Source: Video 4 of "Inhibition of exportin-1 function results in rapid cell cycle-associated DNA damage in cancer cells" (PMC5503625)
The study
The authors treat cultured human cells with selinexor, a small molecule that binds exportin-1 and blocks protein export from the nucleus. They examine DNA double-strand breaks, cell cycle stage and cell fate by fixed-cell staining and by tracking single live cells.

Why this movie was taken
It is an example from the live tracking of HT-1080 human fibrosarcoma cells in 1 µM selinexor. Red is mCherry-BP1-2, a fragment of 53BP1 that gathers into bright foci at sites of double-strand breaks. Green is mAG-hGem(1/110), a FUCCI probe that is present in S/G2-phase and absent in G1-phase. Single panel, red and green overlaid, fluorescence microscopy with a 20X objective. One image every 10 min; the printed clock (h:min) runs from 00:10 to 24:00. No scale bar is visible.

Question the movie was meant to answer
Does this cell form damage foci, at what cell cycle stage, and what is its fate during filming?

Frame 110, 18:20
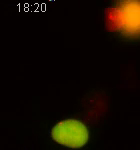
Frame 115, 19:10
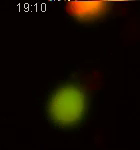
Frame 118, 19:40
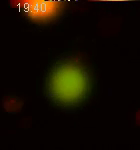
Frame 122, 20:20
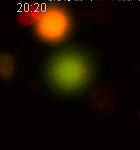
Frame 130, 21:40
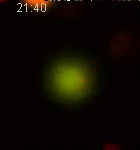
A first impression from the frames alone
A cell with lasting S/G2 damage foci spends about 3.5 h rounded and still divides in two. Seen: the cell rounds near 19:00, keeps mAG-hGem as one round body, separates into two lobes by 22:40 and has almost no geminin by 23:00. A geminin-rich neighbour probably divides in a little over an hour (15:10 to 16:20) in the same drug and field. Known: an active spindle checkpoint holds APC/C off, and exportin-1 has reported roles at kinetochores. Inference: selinexor may slow chromosome attachment in some cells, or unresolved DNA may delay only damaged ones. The two cells differ in visible damage, but the neighbour's mCherry is too weak to score, so damage dependence is open.

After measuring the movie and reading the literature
Drug-treated cell takes nearly four hours to divide
Two of the three fibrosarcoma cells whose whole division could be timed in an export-blocking drug took 3 h 40 min and about 7 h to divide, while the third took 70-90 min; the same group had already tabulated a longer average mitosis with this drug in this cell line.

The deciding tests are missing: no untreated HT-1080 movie, no chromosome or checkpoint label, no rescue. What follows establishes timing in a few cells, not cause.

The timing is real. The tracked cell has a sharp, indented nucleus at 18:50 and is a smooth round body at 19:00. Its geminin probe spreads without being lost: peak brightness drops and area grows in one frame while total green stays near 120,000. That is expected of nuclear envelope breakdown; a drift out of focus alone would not fit as well. Green holds until about 22:00, begins to fall at 22:10, and the cell has two lobes at 22:40 and two red nuclei by 23:00. Breakdown to cleavage takes 3 h 40 min.

Two of three timed HT-1080 mitoses in selinexor were this long. In Video 5 the nucleus disperses at 24:20 and the cell cleaves at about 31:20. The third, the neighbour, took 70-90 min, so the drug does not always hold cells. In other conditions mitoses were short: one HT-1080 cell in etoposide, about 40 min, and 8 of 8 RPE1 mitoses in selinexor, about 20-40 min. The RPE1 cells divided within the first hours and are another, non-transformed line.

The claimed link to lasting damage is not shown. Foci in the main cell weaken before rounding though they remain detectable, and the Video 5 cell, which by its legend appears to repair its damage, was held longer. The short neighbour cannot be scored for damage. Both long cells did pass through S phase in the drug and did form foci, so an earlier injury stays possible. Breaks can delay anaphase through the spindle checkpoint; Crm1 inhibition is reported to disturb RanBP2/RanGAP1 at kinetochores, yet RanGAP1 without its export signal causes no mitotic defect. Video 5's slow green decline before exit is unexplained.

The source paper's Figure 5C marks this cell as dividing at 20:50, midway through the hold, and no mitotic duration was found in the passages read. The nearest paper, PMC4585873 from the same group, already tabulates average mitosis as 1 h untreated and 2 h in selinexor in this line. What remains new is the size of two individual holds that still ended in division. Both cells were chosen by the authors as examples, so their frequency is unknown. Timing breakdown to cleavage in the tracked population, against focus history and phase at drug addition, would settle it.

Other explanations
1. Unresolved damage delays anaphase (first reader's alternative). FOR: 2 of 2 long cells had foci at some time; breaks, including those made in interphase, can delay anaphase through the spindle checkpoint. AGAINST: the Video 5 cell, which the legend says appears to repair its G1 damage, was held longer; foci in the main cell were weakening before rounding; the review refers to relatively high levels of breaks. The short neighbour's damage cannot be scored, so 0 cells test the contrast. About 20%.
2. S phase in drug leaves under-replicated DNA. FOR: 2 of 2 long cells went through S phase in drug; early S and S/G2 are lengthened in the earlier paper. AGAINST: no marker; the neighbour's S-phase timing is unknown. About 25%, overlapping with rival 1 and with the indirect drug effect.
3. Phototoxicity or slow-dividing reporter cells. FOR: imaging every 10 min for up to 72 h; no untreated movie. AGAINST: the etoposide cell took about 40 min (n = 1, exposure and time under imaging unknown); published untreated mean is 1 h. About 20%.
4. Rounding before mitotic entry, or loss of focus only. AGAINST: nuclear outline vanishes in one frame at near-constant total green in 2 of 2 long cells. Under 5%.
5. Slippage or failed cytokinesis. AGAINST: both long cells give two lobes and two red nuclei. FOR a leak: Video 5 green declines slowly (129k to 97k over about 4.5 h) before falling faster; bleaching or slow degradation is not separated.

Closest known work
Nearest: PMC4585873 (opened by keyword). Same group, cell line, FUCCI tracking and drug; its table gives average mitosis of 1 h untreated and 2 h in selinexor, and 8% of deaths occur in mitosis. Left as new: individual holds of 3.7 and 7 h that end in division, in cells with a damage reporter. It also reports that late S/G2-treated cells pass through mitosis, with little effect on G2 cells.
PMC12713331 (opened): review; breaks delay anaphase through the spindle checkpoint, also after interphase damage. Differs: radiation in HeLa, no selinexor.
PMC12246119 (opened): Crm1 recruits RanBP2/RanGAP1 to kinetochores and leptomycin B perturbs this; cells with RanGAP1 lacking its export signal show no mitotic defect. Differs: no mitotic timing under selinexor in the passages read.
PMC4373099 (abstract only): Mps1 export depends on Crm1. PMC12316910 (abstract only): G2 damage causes bypass of mitosis, unlike the division here.

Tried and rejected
Loss of focus as the cause of rounding: rejected by near-constant total green with a one-frame change in area. Foci persisting through mitosis: a small red speck lies near the cell at 20:00-22:40, but contrast is low and debris drifts past, so not claimed. Automatic RPE1 track ends mixed divisions with tracking breaks; strips were read by eye, and of 9 rows with mitotic rounding the one without visible breakdown was left out, giving 8. A Video 5 neighbour is round with red chromatin-like streaks in visits between 25:30 and 32:30 without dividing; it leaves the frame, so identity is unsure and it is not counted. Another round green neighbour in Video 5 (29:20 to 32:30) is also not counted because its entry and end are not seen. Searches for selinexor and mitotic duration gave only PMC4585873; HT-1080 mitotic timing and damage-delay searches gave no direct match.

